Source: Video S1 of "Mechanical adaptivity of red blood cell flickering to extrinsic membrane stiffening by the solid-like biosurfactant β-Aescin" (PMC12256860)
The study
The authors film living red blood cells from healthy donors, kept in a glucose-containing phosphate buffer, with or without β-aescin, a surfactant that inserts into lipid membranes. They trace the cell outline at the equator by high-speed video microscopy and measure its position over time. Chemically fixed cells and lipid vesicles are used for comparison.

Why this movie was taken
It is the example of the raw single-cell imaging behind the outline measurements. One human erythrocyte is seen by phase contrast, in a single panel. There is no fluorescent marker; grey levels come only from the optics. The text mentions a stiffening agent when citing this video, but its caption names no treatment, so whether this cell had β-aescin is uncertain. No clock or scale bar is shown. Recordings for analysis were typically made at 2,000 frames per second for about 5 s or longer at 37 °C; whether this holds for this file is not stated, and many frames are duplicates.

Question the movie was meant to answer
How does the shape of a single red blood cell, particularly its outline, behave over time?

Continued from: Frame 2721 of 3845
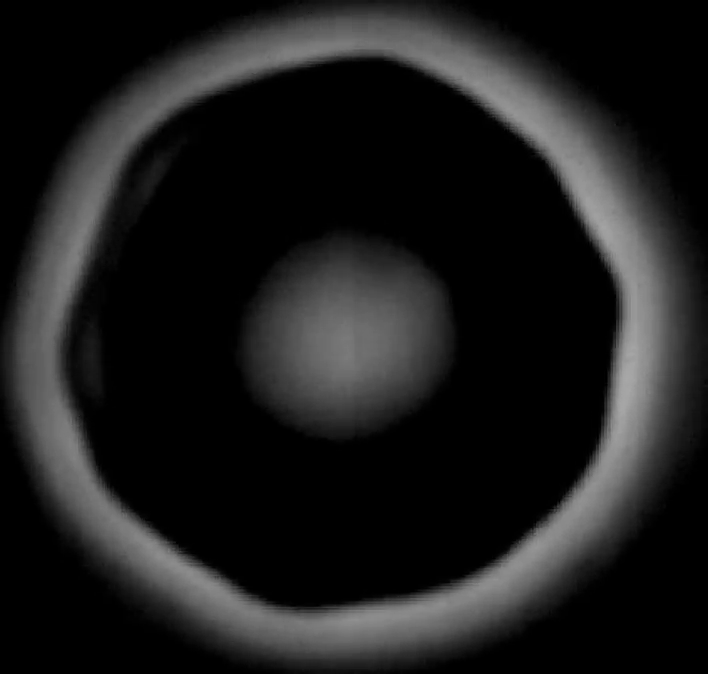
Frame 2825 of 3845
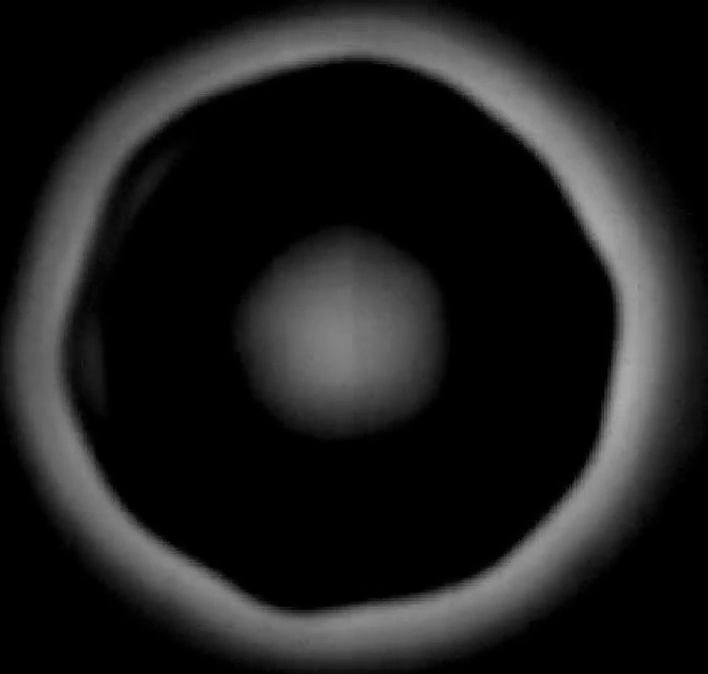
The thin centre becomes rounder and brighter than at any sustained stretch so far. Its familiar shoulder appears early in a rounded triangle, then weakens through angular and oval forms to the faintest it has been on average, while the centre climbs to its brightest late in the interval. The two membranes have probably drawn closer across the middle of the dimple, with haemoglobin solution moving outward toward the rim. This lasts longer than the usual flicker, so the centre also drifts slowly.

The rim near the shoulder stays mostly dented, and the corner beside it softens and sharpens. That corner has been visible since early in the recording, so only its sharpness fluctuates, like that of the other lasting corners. When this rim fills out, the membrane beside the lasting corner opposite the shoulder tends to be dented, and the reverse. A shared bending mode, or cytoplasm shifting within a fixed volume, could link them, but the tendency is weak, rests on few repeats, and may be chance.

Both bright patches persist, so that rim surface probably remains tilted. Overall size holds.

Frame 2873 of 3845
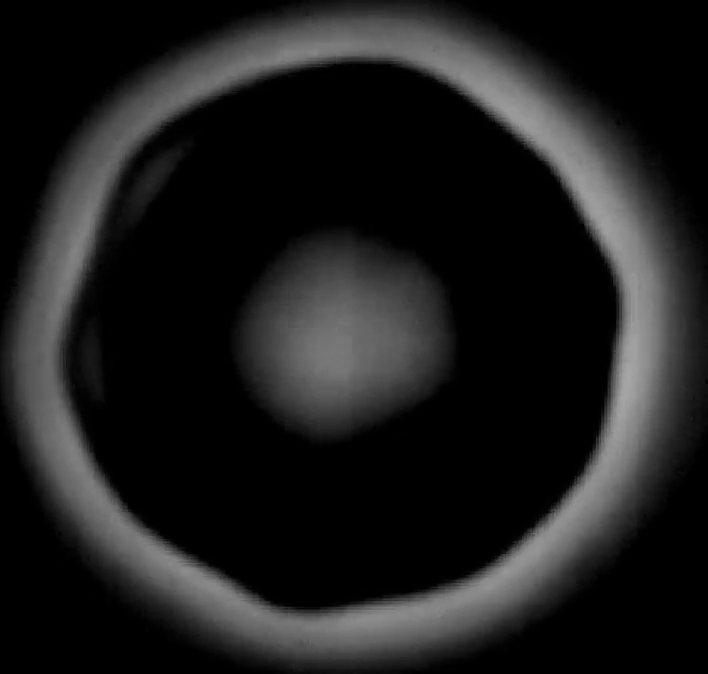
The cell's thin centre recovers its directional bias while other bending modes compete with it. The dimple first widens slightly at its familiar shoulder, then narrows into a tilted oval, stretches toward the shoulder and ends as a rounded triangle. Its flank below the shoulder flattens, with a blunt point at the flank's far end. This arrangement resembles an earlier one, so the thin centre probably revisits a few favoured shapes set by its resting geometry and skeleton.

At the equator near the shoulder, the corner sharpens early, one adjoining stretch dents, and both then soften. That dent coincides with one beside the opposite lasting corner, which weakens the opposite-sense pairing suggested last time. Another stretch, next to the larger bright patch, dents midway and fills out by the end, so bendable rim is widely distributed. That patch fades and then strengthens while its neighbour changes little, again suggesting separate local surface tilts. Overall size and the lasting corners hold.

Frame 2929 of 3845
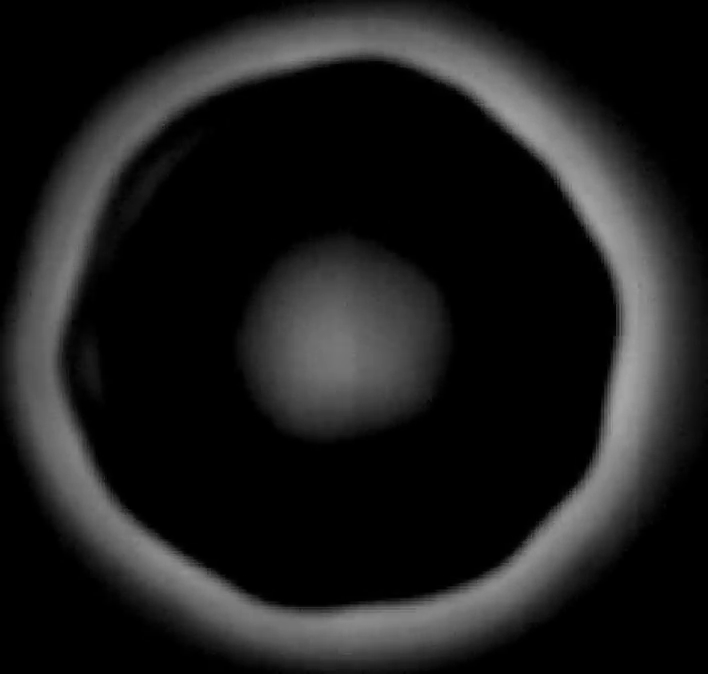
The rim's bending has spread to another stretch, the one facing the dimple's flank below its shoulder. This stretch starts smoothly curved, flattens between blunt corners midway, refills, and ends slightly dented beside a sharpened corner. Such quick reversals fit spare membrane bending locally while the bilayer and skeleton pull it back. The dent beside the lasting corner opposite the shoulder eases, returns and ends nearly straight, as expected where the resting outline is almost flat.

The dimple lengthens toward its shoulder, becomes rounder and squarer, then rebuilds the shoulder, flat flank and blunt point before softening. The shoulder is strong again and the centre dimmer, so the recent round, bright state has passed. This return to the same arrangement supports the idea that the thin centre revisits a few favoured shapes. The flank is flattest while the facing rim is smooth, again suggesting loose coupling.

The larger bright patch ends longer but fainter, probably because the rim surface there has become less steeply tilted. Overall size and the haemoglobin-rich rim hold.

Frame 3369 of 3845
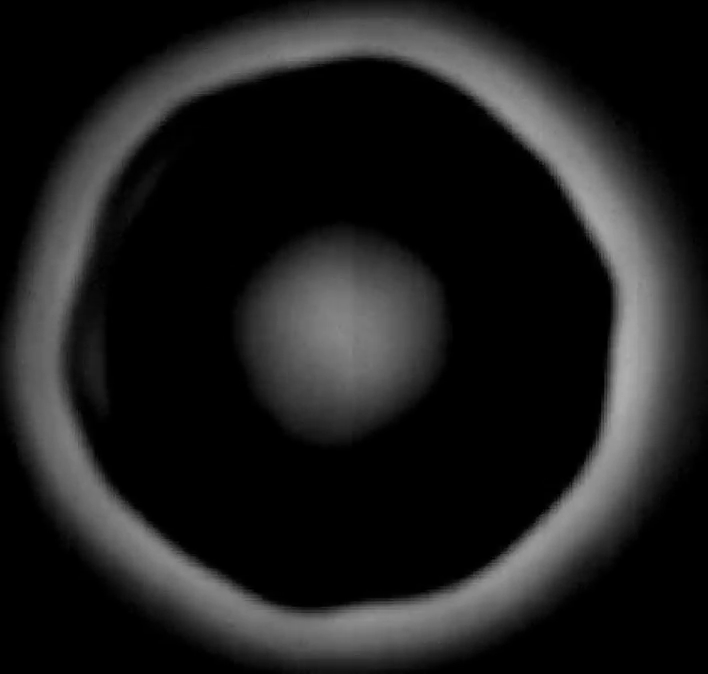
The rim's two flat stretches have settled into different states. Near the shoulder, the stretch beside the blunt corner is dented at more than four instants in five, smoothing only briefly, and ends nearly straight. Beside the lasting corner opposite the shoulder, the dent that used to come and go is now seldom present. Both sites still flicker, so their resting positions have probably shifted slightly in opposite directions, a slower change than the bends themselves. Slow remodelling of skeletal tension or a change in contact with the glass could cause it; the movie does not say which.

The rim facing the flank below the shoulder has recovered. Its dent disappears early as the equator fills into a smooth curve, and later it mostly only flattens, so the spread of bending there left no lasting deformation.

The dimple forms a point on the side away from its shoulder early on, and its shoulder then strengthens, whether the facing rim is dented or not. It ends rounder and brighter, probably with its two membranes closer. Across the cell, the larger bright patch shrinks and fades as its neighbour lengthens, so surface tilt has probably shifted along the rim, though edge optics could contribute. Overall size and the lasting corners hold.

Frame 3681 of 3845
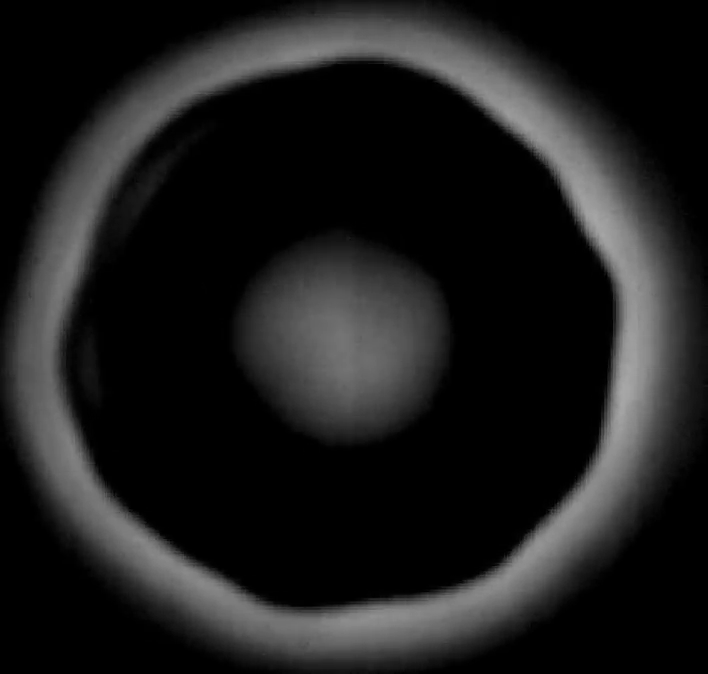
The rim near the dimple's shoulder is now dented almost without a break, the most persistent bend so far. The stretch beside the blunt corner is indented at about two-thirds of instants early in the interval and at nearly all of them afterwards, deepening and easing without filling out for long. Its resting curvature, close to zero before, therefore appears to have turned slightly inward, although the flicker on top of it continues. The shoulder peaks early, then averages weaker as the dent becomes steadier, and the interval ends with a dent beside a rounded dimple, so centre and rim still look loosely coupled.

The stretch facing the flank below the shoulder fills out, then ends flattened beside a sharpened corner, much as before its last recovery. The dent opposite the shoulder is nearly gone.

The dimple goes from a rounded triangle through oval and squarish forms to a rounder, dimmer one, its centre having dimmed and recovered on the way. Across the cell, the larger bright patch regains length while its neighbour shortens, so the suggested shift in surface tilt was reversible. Overall size and the lasting corners hold.

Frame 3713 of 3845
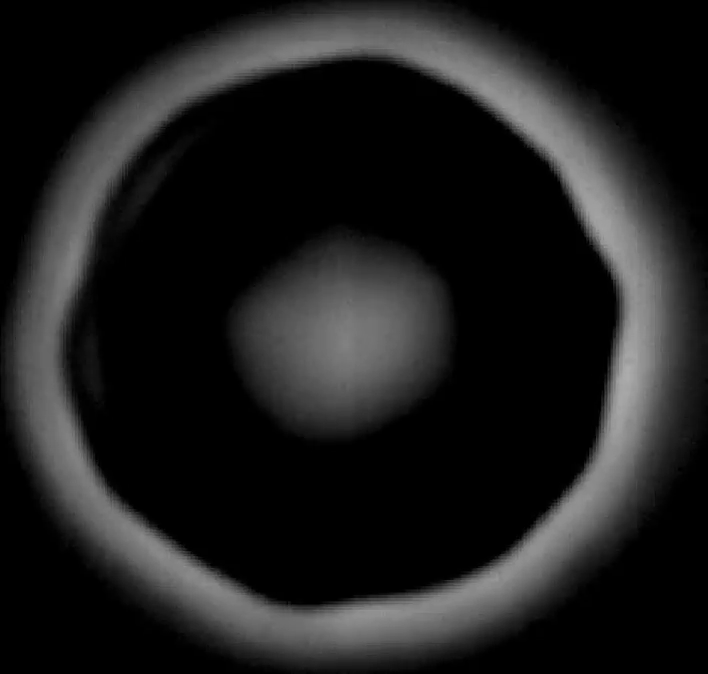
The cell's thin centre sharpens its familiar shoulder, softens it and sharpens it again within this short stretch, so the most pointed shape is reached repeatedly but not held. At the second peak, the dimple's border beside the shoulder bends slightly inward. There the two membranes have probably moved apart locally while they stay close at the shoulder, with haemoglobin solution shifting between the two places. The dimple then broadens and ends blunt-cornered, with its centre brighter, so the latest dimming was again reversible.

The rim near the shoulder stays dented throughout, deepest around the first peak and only slightly shallower at the end. The shoulder meanwhile swings through its full range, which again suggests loose coupling. The stretch facing the flank below the shoulder refills, and the dent opposite the shoulder deepens slightly before straightening. These recoveries fit bilayer stiffness and the skeleton pulling spare membrane back, whereas the dent near the shoulder behaves more like part of the current resting shape. By the bright patches, the equator ends slightly indented between them. Overall size and the lasting corners hold.

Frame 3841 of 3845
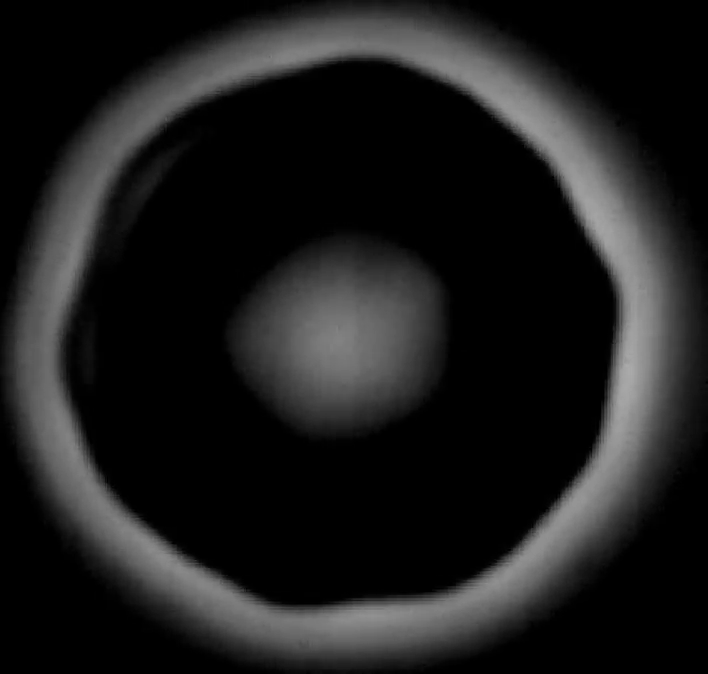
The cell ends the recording still flickering as the same discocyte. Its dimple dims and squares or rounds at some instants, shows a strong shoulder at most of them, and ends slightly smaller, with a blunt point on the side away from the shoulder. The centre is bright again, so this dimming reversed too, probably as the two membranes drew back together.

The rim near the shoulder stays shallowly dented almost throughout. Beside the lasting corner opposite the shoulder, a dent appears only now and then, and over the recording its presence shows no relation to the shoulder. The smaller bright patch fades, probably as that surface tilts less.

Over the whole movie, fast, local, reversible bends ride on lasting corners and favoured sites, without swelling, crenation or lysis. A slower drift accompanies them: the dent near the shoulder has gone from intermittent to nearly constant, the one opposite has become rare, and the dimple now reaches farther on its far side. The bilayer and skeleton evidently hold one irregular resting shape that shifts slightly. This cell alone cannot reveal thermal versus ATP-driven shares, or β-aescin stiffening.

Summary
A human red blood cell couples a fluid lipid bilayer to an elastic spectrin–actin skeleton around concentrated haemoglobin. Its spare membrane area lets the surface bend, while bilayer stiffness and the skeleton pull it back and cytoplasmic viscosity damps the motion. Thermal forces contribute to this flicker; the role of ATP is debated. ATP depletion reduces flicker (PMC12915208), but one study concluded that ATP maintains the membrane's properties rather than driving the motion (PMC3416845).

This cell stays a discocyte from frame 1 to 3841. Its outlined area varies by only about 0.2%, and its rim stays dark, although the rim is shown fully black and its thickness cannot be read. The dimple's border departs from its mean by about 4% of its radius, the equator by about 0.5%. The dimple's shoulder fluctuates in strength but is almost always present. It is most strongly drawn out around 990–1030 and weakest around 2800, when the centre is brightest. Dimming of the centre reverses each time, so it probably reflects changing membrane separation.

Slower changes accompany the flicker. The rim near the shoulder is dented in about half of the frames early on, most of them after about 2530 and nearly all after about 3480. The dent opposite becomes rare after about 2930. Most of the flicker has already changed between frames seven apart, so the notes' sequences are samples of it. Only frame numbers give order; real durations are unknown.

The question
The outline fluctuates locally and reversibly around a stable, slightly irregular disc. Stretches between corners bow out, flatten or dent, while the main corners keep their places, as frames 1, 1329, 2369, 2873 and 3841 show. The dent and recovery at 1329–1353 is one clear example. Dents form where the average outline is nearly flat, not where the membrane moves more. The average outline itself drifts by up to about 1% of the radius, with no visible rotation. The cell does not progressively swell, become spiculated or lyse.

The movie answers the question clearly for the kind of motion, but only partly overall. Physical amplitudes and rates need a known scale and frame rate. One cell of uncertain treatment cannot show whether β-aescin stiffens the membrane, or separate thermal from active motion.

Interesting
1. The equator's corners persist while the membrane between them flickers, yet one stretch slowly settles inward. Uneven skeletal tension or adhesion to the glass could hold the corners, and a slow change in either could shift the stretch. I am confident of the corners and fairly confident of the drift, but not of the cause. Longer timed recordings, imaging the contact zone by interference reflection, and rotating or lifting the cell with optical tweezers would separate these.

2. The dimple's shoulder is a standing feature, and the steadiest part of the dimple's border, so it probably reflects a tilted resting shape rather than a soft spot. Its strength shows almost no relation to bending of the rim. The overall sizes do move together: the dimple tends to be smaller when the outline is wider (correlation about −0.7). Haemoglobin solution shifting at fixed volume could explain this, but so could small focus changes. Quantitative phase imaging with centre–rim cross-correlation, before and after ATP depletion, would test it.

3. Bright patches inside the rim, away from the shoulder, are almost always visible but vary in strength, partly separately, and are faintest around 2370–2530. The surface there may tilt or thin locally. I have low confidence, because each brightens when the nearby outline moves inward, as a phase-contrast edge effect could also do. Height maps from digital holography, repeated after turning the cell, would tell.

